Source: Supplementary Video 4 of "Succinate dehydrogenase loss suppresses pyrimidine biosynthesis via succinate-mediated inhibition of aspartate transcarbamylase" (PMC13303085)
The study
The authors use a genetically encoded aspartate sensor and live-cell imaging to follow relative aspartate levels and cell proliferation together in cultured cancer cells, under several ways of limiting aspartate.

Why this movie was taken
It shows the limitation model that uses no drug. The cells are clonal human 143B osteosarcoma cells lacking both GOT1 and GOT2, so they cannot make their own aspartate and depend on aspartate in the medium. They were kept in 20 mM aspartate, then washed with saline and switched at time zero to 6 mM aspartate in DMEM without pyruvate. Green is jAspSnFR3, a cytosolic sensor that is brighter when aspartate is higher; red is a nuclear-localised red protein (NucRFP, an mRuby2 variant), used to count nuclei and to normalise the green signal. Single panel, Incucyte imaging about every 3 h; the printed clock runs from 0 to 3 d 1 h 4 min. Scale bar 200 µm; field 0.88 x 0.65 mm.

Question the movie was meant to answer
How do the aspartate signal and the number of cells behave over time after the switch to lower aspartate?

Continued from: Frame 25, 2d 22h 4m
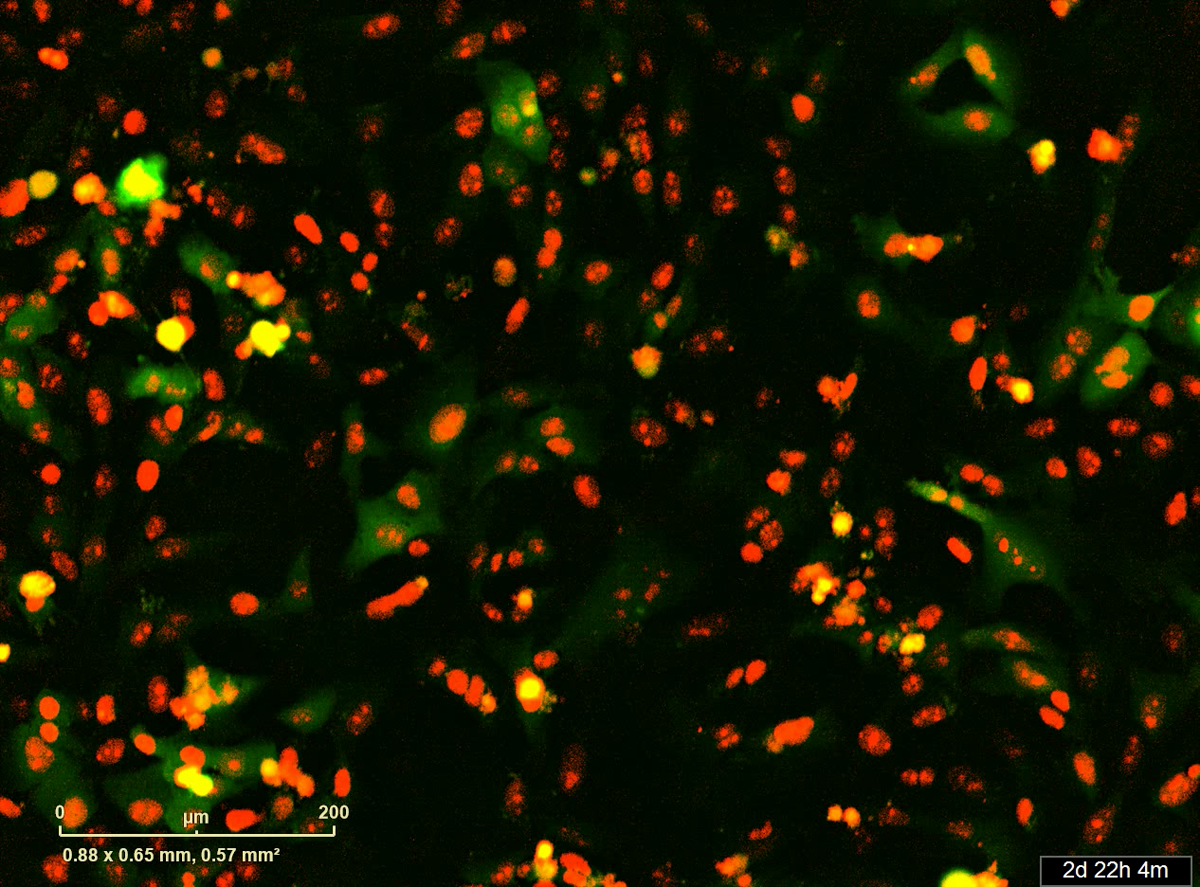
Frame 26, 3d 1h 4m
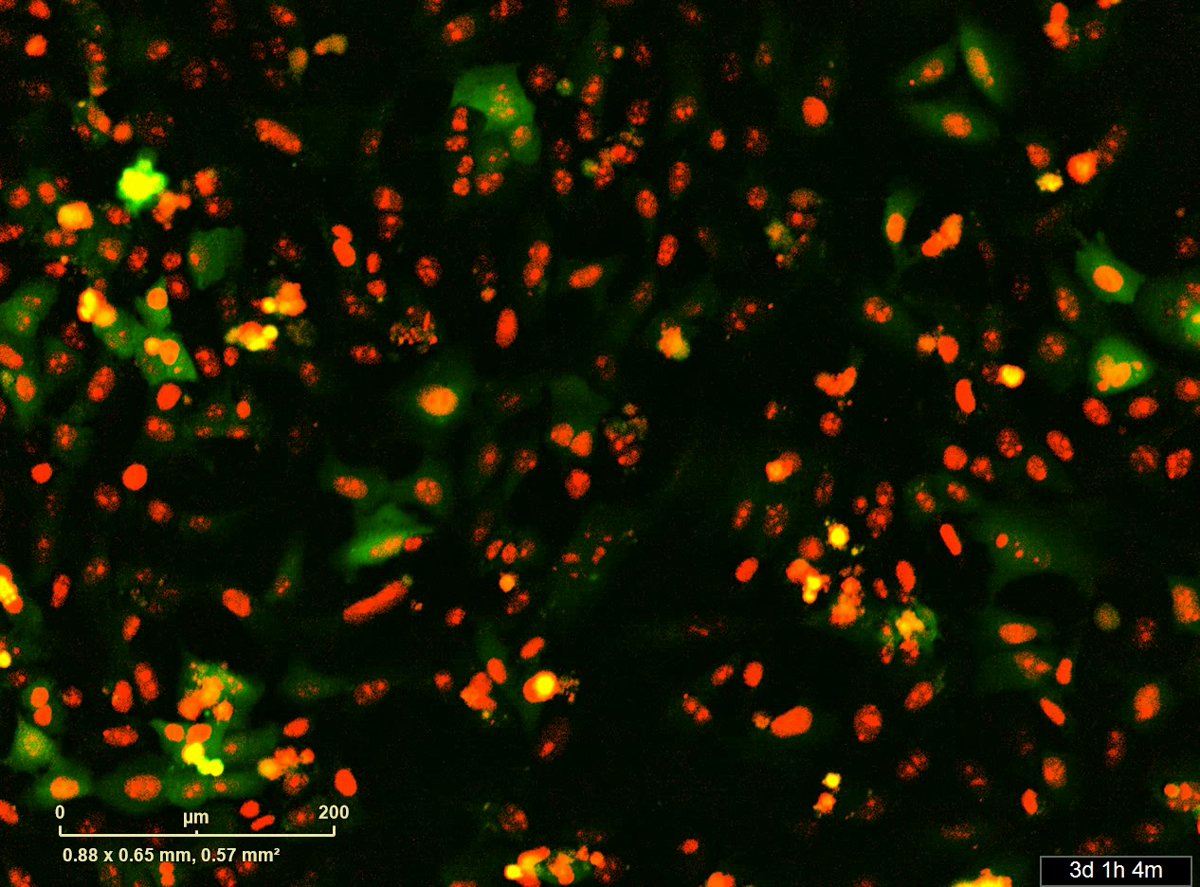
The cells end three days still surviving and dividing, with free aspartate well below its starting level. In the left group, the smooth, compact body intense in both reporters has been replaced by spread, jAspSnFR3-positive cytoplasm around dense nuclei. That cell was therefore probably alive, and either divided or simply re-spread; its dimmer sensor signal again fits flattening. At lower right, the two compact nuclei have moved apart, supporting a completed division. The intense body just beyond the left group remains condensed and lobed, more like a dying cell, and a nearby cluster of NucRFP fragments suggests another nucleus breaking up.

At upper right, the three cells around the gap have pulled into separate spindles, so the recent daughters now look independent. The bright polygonal cell left of centre has contracted around one nucleus, a second now lying apart, so its local brightening is probably thickness.

Across the movie, the perinuclear sensor signal falls to about a third of its start by 16 h and near background by 28–40 h, then creeps back to about a third by 73 h. Countable nuclei rise from about 120 to 250 by 28 h but only to about 415 by 73 h. Uptake from 6 mM thus seems to support proliferation with little free aspartate, but growth clearly slows after the pool has fallen; fragments, migration and crowding make the late rate approximate.

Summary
These GOT1/GOT2-lacking 143B cells must import the aspartate they spend on protein and nucleotides, so their cytosolic pool reflects uptake minus use and dilution by growth. At time zero, cells loaded at 20 mM showed clear but uneven jAspSnFR3 signal. After the switch to 6 mM, the background-subtracted signal around the typical nucleus was about a fifth lower by 4 h, had lost about 60% by 13 h and 70% by 16 h, and lay near background from 28 to about 40 h. From about 49 h it crept up again, to about a third of its start by 73 h. NucRFP did not fall, arguing against general reporter loss. In other cells lacking both GOTs (H1299), the sensor also settled about 11 h after aspartate withdrawal, and even 10 mM barely raised it above depleted medium [PMC10942590].

The cells nevertheless kept dividing, fastest in the first 28 h, and late divisions were still visible, notably the upper-right pair that separated at 61–67 h and a lower-right pair at 64–73 h. Supply from 6 mM therefore probably supports growth with little free aspartate left. Some cells condensed and fragmented, and remains accumulated late. Compact cells often brightened in both reporters, but several re-spread or divided, so that brightness mostly reflected thickness.

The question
After the switch, the aspartate signal falls within the first day and then stays low, while cell number keeps rising but more slowly. Countable nuclei go from about 120 to 250 by 28 h, 280 by 40 h and 415 by 73 h. Doubling takes about a day up to 28 h and about two and a half days afterwards. Most of the sensor fall is over by 16 h, before the count slows, so proliferation appears to lag the pool. Comparing 0, 28 and 73 h shows this most plainly.

The movie answers the question for direction and order. Exact rates are less certain, because remains, crowding and migration affect counts, and faint signal near background could hide further decline. Without a 20 mM control or a calibrated jAspSnFR3/NucRFP ratio, the movie cannot show that 6 mM caused the decline or that low aspartate, rather than crowding or death, slowed growth.

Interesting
1. Sensor signal partly returns late. A bright minority is more evident at 73 h than at 40 h, and signal also rises slightly around isolated nuclei, so crowding alone does not explain it. Cells could use less aspartate as growth slows, improve import, express more sensor, or take up aspartate released by dying cells; glare and thickness may add. The rise is fairly sure, the cause is not. Lineage tracking, an aspartate-insensitive control sensor and labelled-aspartate uptake would separate these.

2. NucRFP brightens by roughly a quarter, mostly after 25 h, when jAspSnFR3 is already low and growth is slowing. A stable protein might accumulate as division slows, or nuclei might become more compact. This would lower the normalised ratio somewhat but cannot produce the early sensor fall. Per-nucleus integrated intensity against cell-cycle time, beside 20 mM controls, would test it.

3. Mitosis sometimes fails. A round, probably mitotic cell at upper left at 40 h became one large cell with scattered nuclear pieces by 46 h, brightened, and collapsed by 64–67 h. Nucleotide shortage might cause replication stress, but one multinucleate cell was present at time zero, so this is tentative. Faster imaging, γH2AX and caspase reporters, and nucleoside rescue would help.

